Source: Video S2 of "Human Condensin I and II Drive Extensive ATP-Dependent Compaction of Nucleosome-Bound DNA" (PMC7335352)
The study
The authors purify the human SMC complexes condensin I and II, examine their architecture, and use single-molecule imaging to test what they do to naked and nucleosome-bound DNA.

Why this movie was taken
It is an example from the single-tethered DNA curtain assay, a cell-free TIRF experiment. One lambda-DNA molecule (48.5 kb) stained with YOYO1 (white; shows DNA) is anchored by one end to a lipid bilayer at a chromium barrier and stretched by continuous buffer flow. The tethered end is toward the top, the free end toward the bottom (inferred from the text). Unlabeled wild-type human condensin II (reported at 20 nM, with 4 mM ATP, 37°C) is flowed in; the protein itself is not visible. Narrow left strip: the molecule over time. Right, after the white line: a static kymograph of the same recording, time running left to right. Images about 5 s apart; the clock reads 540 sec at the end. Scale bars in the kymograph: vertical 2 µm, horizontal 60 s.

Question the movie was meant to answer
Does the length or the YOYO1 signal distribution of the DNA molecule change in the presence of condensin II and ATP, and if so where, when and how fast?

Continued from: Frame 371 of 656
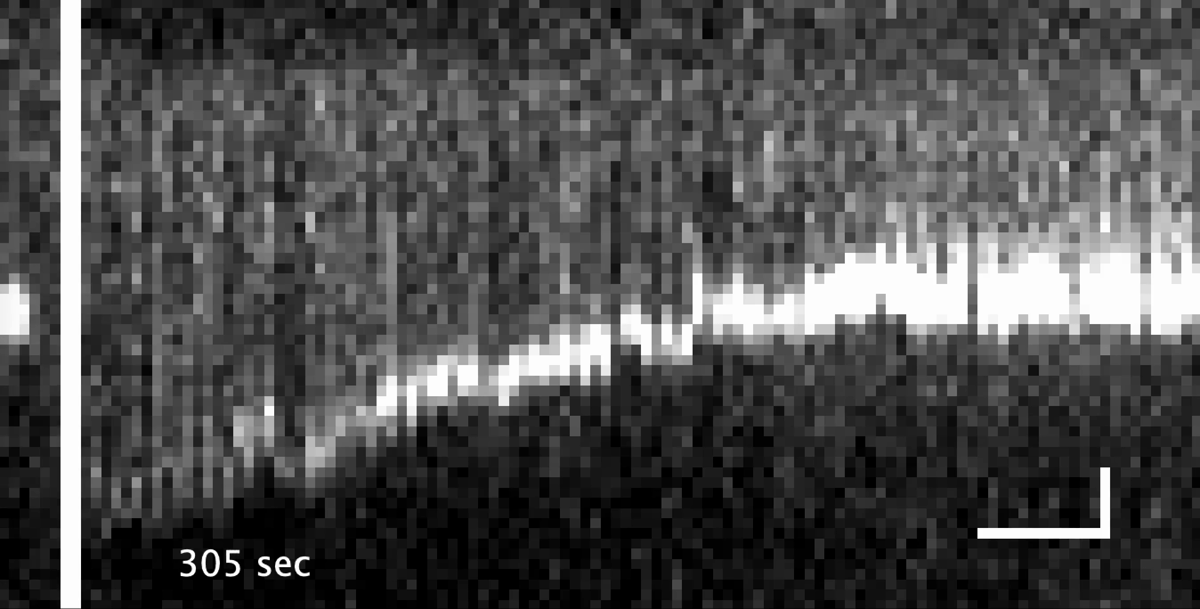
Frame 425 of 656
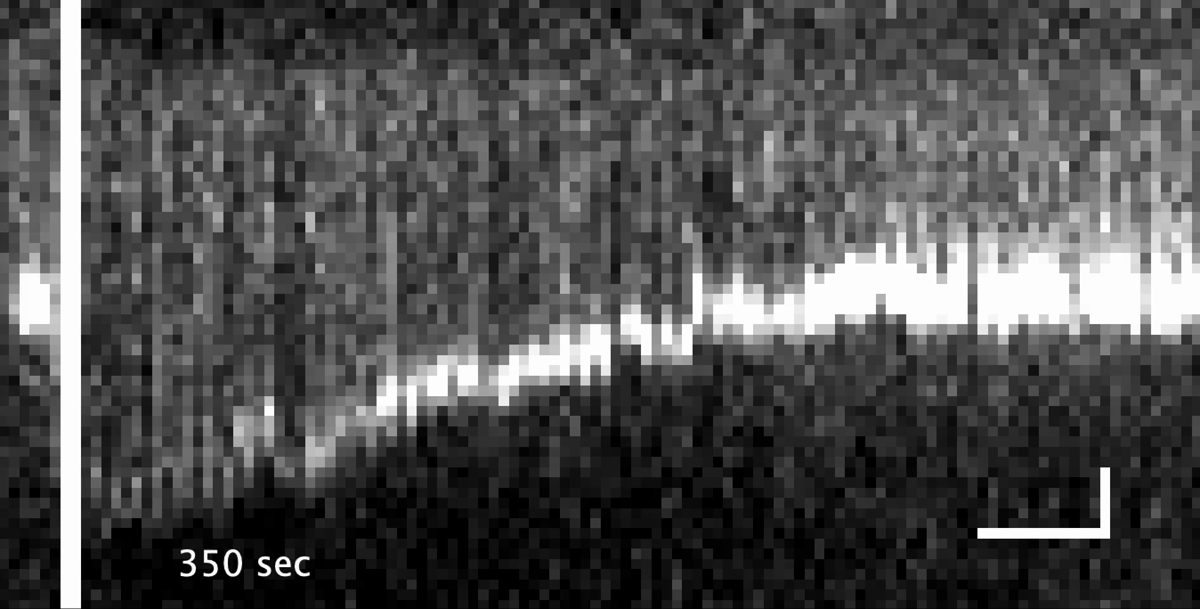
Condensin II holds the DNA compacted against flow but adds little for most of this interval. From 305 to 345 s the YOYO1 focus stays within about one pixel of its mean place, apart from small wobbles, with no cumulative advance or slip. At 350 s it lies about 0.4 µm closer to the tether, too little in a single image to establish that retraction has restarted. The average, about 0.01 µm/s, resembles the 145-195 s lull. Stalled loops or stable bridges could hold the cluster this way, and since compaction restarted after that lull, a final tension limit need not have been reached.

By 350 s the cluster has swung fully back into the strip and is large and bright, which supports the idea that its smaller appearance at 305 s reflected cropping rather than released DNA. The focus dims at 330 s while the upstream DNA is at its brightest, from 330 to 340 s, so their brightness need not rise and fall together as it would if the whole molecule moved in depth. No second stable cluster forms. Faint signal reappears beside and downstream of the focus, probably the neighbouring molecule, but renewed bridging is not established.

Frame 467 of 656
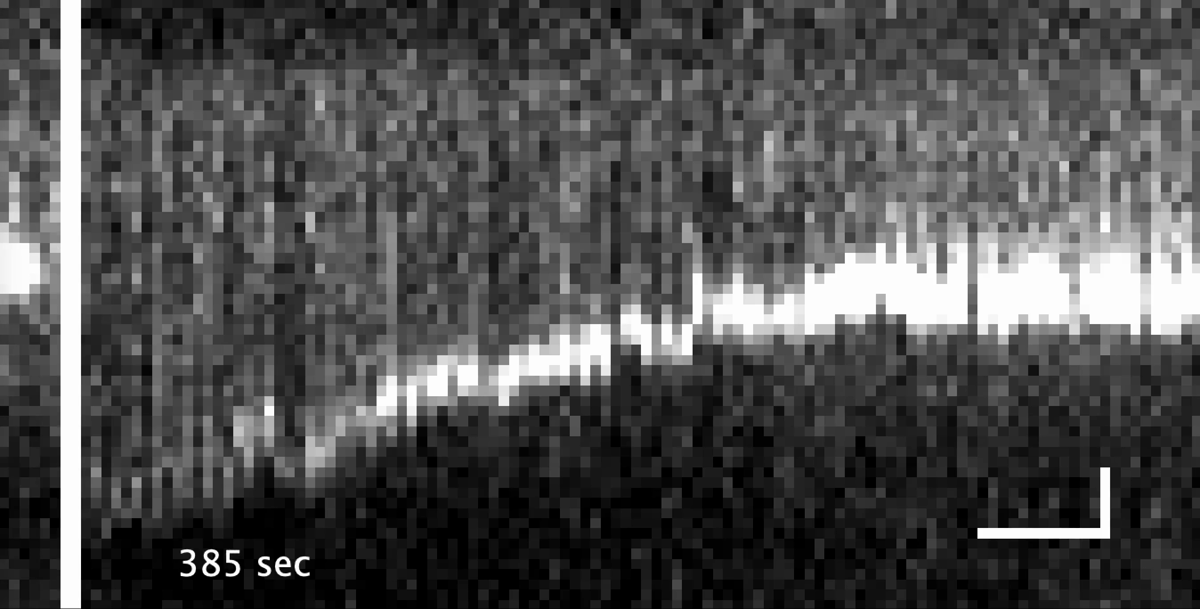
Condensin II adds a little more compaction after the plateau, drawing the YOYO1 focus about 0.9 µm closer to the tether in 35 s and leaving its free-end edge a little over 6 µm from the barrier. The 350 s gain persists through 360 s, so it was real. The focus then advances about 0.4 µm by 365 s, barely moves through 380 s, and gains roughly 0.6 µm by 385 s. That last step rests on one image; without it the gain since 350 s is only about 0.4 µm, so whether the lull has truly ended is open. Reeling by a stalled complex or fresh bridging to upstream DNA could add DNA this way.

The focus looks larger at 370 and 385 s, but the upstream DNA brightens too, so a deeper position in the TIRF field probably contributes. Neighbouring signal appears downstream on opposite sides of the cluster at 365 and 380 s without a visible lasting link, so stable bridging between molecules remains unsupported.

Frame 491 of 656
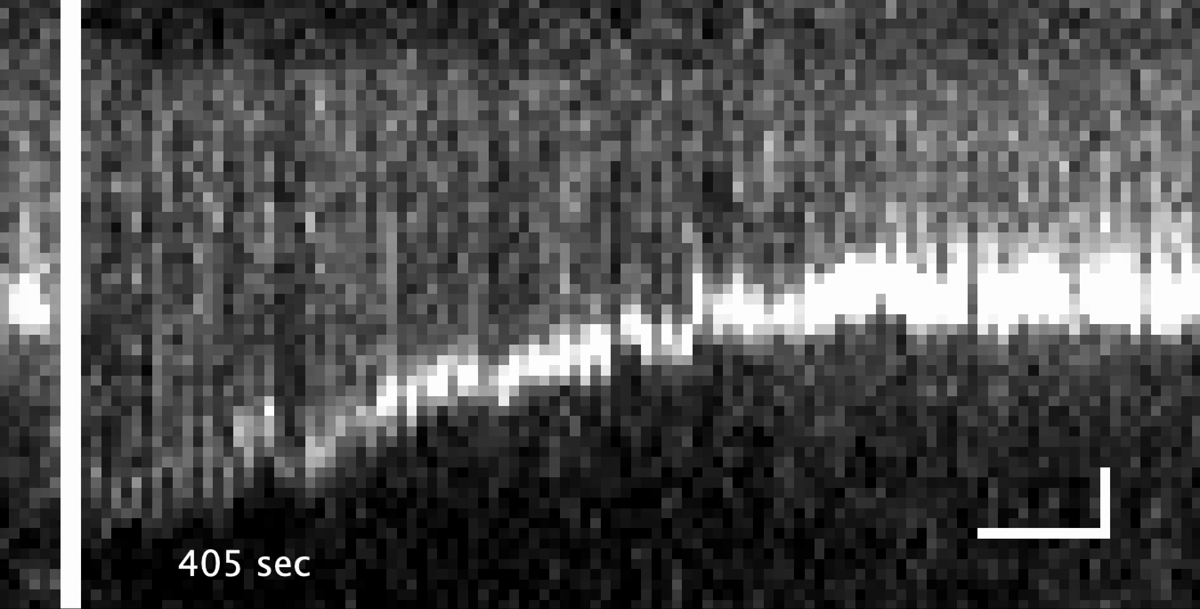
Condensin II does not hold its latest gain. The YOYO1 focus moves about 0.6-0.9 µm away from the tether between 385 and 390 s, which puts it back where it lay at 365-380 s, so the step at 385 s was a single-image excursion, by a loop that slipped at once or by a brief slackening of flow. At 395 s its free-end edge stays within a pixel of that place while a narrow bright extension appears on the tether side. It then drifts roughly 0.5 µm farther by 405 s. The free-end edge is now about 7.5 µm from the barrier, close to its 350 s position, so the later recovery was only partly secure and a tension limit remains possible.

The cluster stays compact and bright, so most DNA is still held. If the slow drift is real, a few loops or bridges probably yielded to the flow. A bright streak persists just upstream at 405 s, perhaps DNA partly paid out or loosely held there, though saturation and sideways swinging prevent measuring how much. No released tail appears at the free end.

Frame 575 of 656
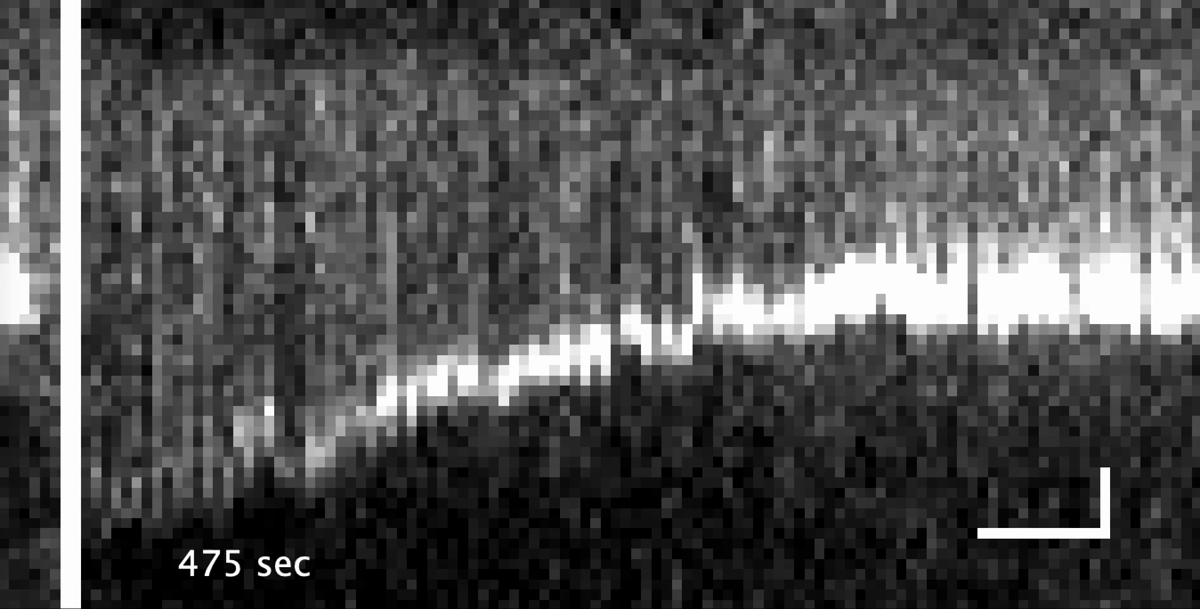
Condensin II now holds the DNA near a steady length, with gathering probably balanced against slippage and drag. The free-end edge of the YOYO1 focus lies within about one pixel of 7.3 µm from the barrier in nearly every image from 405 to 475 s, through repeated sideways swings, with only brief excursions of about 0.6 µm away from the tether at 435 and 445 s. The kymograph's dropout near 430 s is not unpacking: the cluster has swung to the edge of the strip, out of the line the kymograph samples, and it returns to the same place.

At 435 s the cluster is very large and runs sideways into the neighbouring downstream signal, much as at 295 s, but they are separating by 440 s. At 445 s the neighbour itself shows a compact, saturated spot about 2.3 µm downstream of this focus, so condensin II has probably been compacting that molecule too. Contact between such clusters could be a weak bridge or simple overlap, and it explains the enlarged outline at 435 s without added DNA from this molecule.

The tether-side edge fluctuates by 0.6-0.9 µm without net growth since 410 s. Persistent tether-side signal without downstream drift weakens my 405 s reading of that streak as DNA being paid out. A hold this long makes a force-limited plateau more plausible, though earlier lulls also ended.

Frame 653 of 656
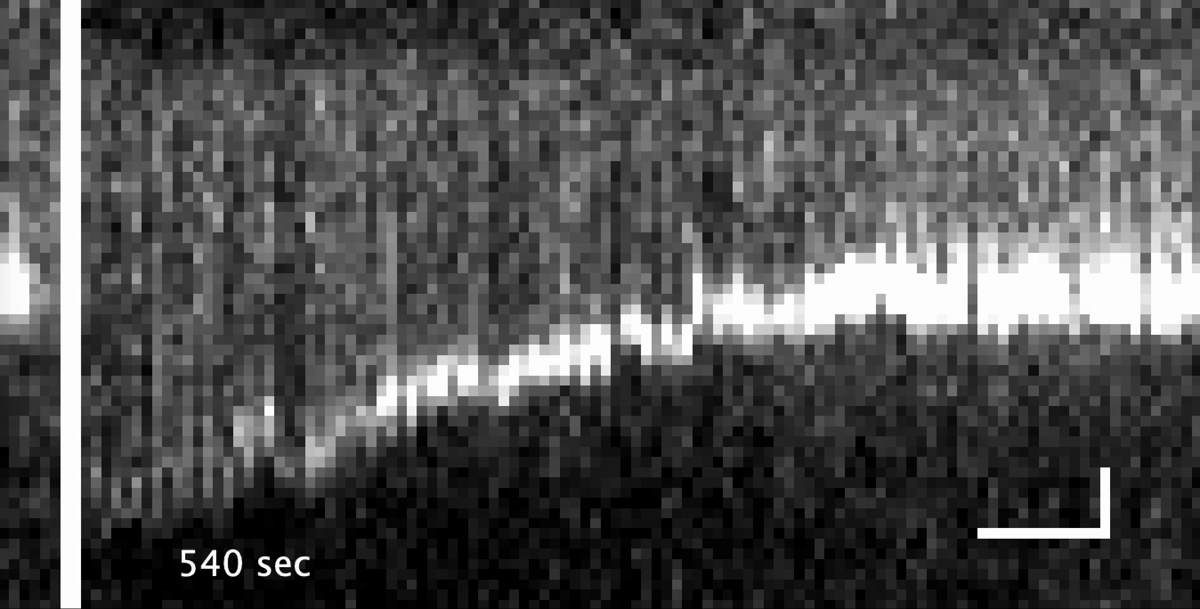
Condensin II holds the DNA compacted to the end of the recording, with no further net gathering or loss. From 475 to 540 s the free-end edge of the YOYO1 focus stays within about one pixel, slipping slightly at 530 s and recovering at 540 s. Its tether-side edge fluctuates without growing.

The hold now spans about 135 s, longer than any earlier lull, and apart from brief excursions the free-end edge has barely moved since about 355 s. It probably reflects stable bridges, or loops stalled where drag on the cluster matches what condensin II can generate. In metaphase frog-egg extract, DNA loop extrusion stalls at about 0.16 pN on average [PMC7316503], whereas yeast condensin compacts DNA against up to 2 pN in magnetic tweezers [PMC5709735], so a modest flow drag could stop extrusion without undoing packed DNA. The upstream DNA is now roughly 60% brighter than in the first minute. It may be less stretched, with less DNA downstream for the flow to pull on, or lie deeper in the TIRF field; if it has relaxed, some of the shortening is passive recoil.

Overall, the DNA shortens from about 13 to 7 µm, mostly between 110 and 300 s at roughly 0.02 µm/s net, in uneven steps from the free end. The concentrated stain and sustained retraction support active compaction, but one molecule with unlabelled protein cannot separate loop extrusion from bridging or establish ATP dependence.

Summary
Condensin II, an SMC ATPase, gathers a flow-stretched lambda-DNA molecule from its free end, where drag tension is lowest, and pulls it toward the tether. The DNA begins extended over about 13 µm. Until about 110 s its free end fluctuates, and a tentative advance at 65-85 s is mostly lost by 95 s. From 110 to 145 s a YOYO1 focus forms there and retracts, reaching roughly 0.07 µm/s, with one quickly recovered slip at 135 s. Compaction then proceeds unevenly: a lull at 145-195 s, gains to 260 s, a slip near 275 s, a jump at 295 s after a second spot appears upstream, and a plateau at 305-345 s. A last gain of about 0.3-0.6 µm follows by 365 s; a further step at 385 s lasts a single image. The free-end edge of the cluster then holds about 7 µm from the barrier until 540 s, apart from brief excursions. Persistent gathering with repeated slips probably reflects a balance between compaction, by loop extrusion, bridging or both, and flow tension.

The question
Yes, both change. The DNA shortens from about 13 to 7 µm, and its initially grainy YOYO1 signal becomes concentrated in one focus at the retracting free end. Sustained shortening starts near 110 s (frame 137), most is complete by 300 s (frames 317 and 371) and nearly all by 365 s, with little net change by 540 s (frame 653). Net speed from 110 to 300 s is about 0.02 µm/s, with bursts several times faster. The movie clearly answers where and when; speed is approximate because of coarse pixels, 5 s sampling and depth fluctuations. Without a no-protein or no-ATP control, it cannot assign cause, show ATP dependence or separate extrusion from bridging.

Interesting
1. The saturated focus lengthens toward the tether, from about 1.2 µm near 260 s to 1.5 µm at 300-345 s and 2.3 µm by 390-400 s, while its free-end edge moves little after 300 s; its saturated core then stays about that long. The upstream DNA meanwhile brightens by roughly 60% from the first to the last minute. More DNA may be joining the cluster, or the DNA may be relaxing under less drag or lying deeper in the TIRF field. Confidence is low because the focus is saturated. Unsaturated imaging with total-intensity accounting would test it.

2. Slips at 85-95, 130-135 and 265-275 s lose only part of the gain since 65 s or are soon reversed, suggesting several loops or bridges that fail separately. Confidence is moderate that these slips are real, low on mechanism; the drop at 385-390 s mostly undoes a single-image excursion. Labelled condensin II, to count complexes and see whether slips coincide with dissociation, and varied flow would test it.

3. The cluster briefly appears joined to neighbouring DNA at 295 s and again at 435 s, and the neighbour carries its own compact bright spot at 445 s. A second spot upstream of the focus at 285-290 s vanishes as the focus jumps at 295 s. Condensin II might transiently bridge molecules or merge clusters, but overlap is equally plausible. Two differently labelled DNAs, with ATP-free and ATPase-mutant controls, would distinguish these.

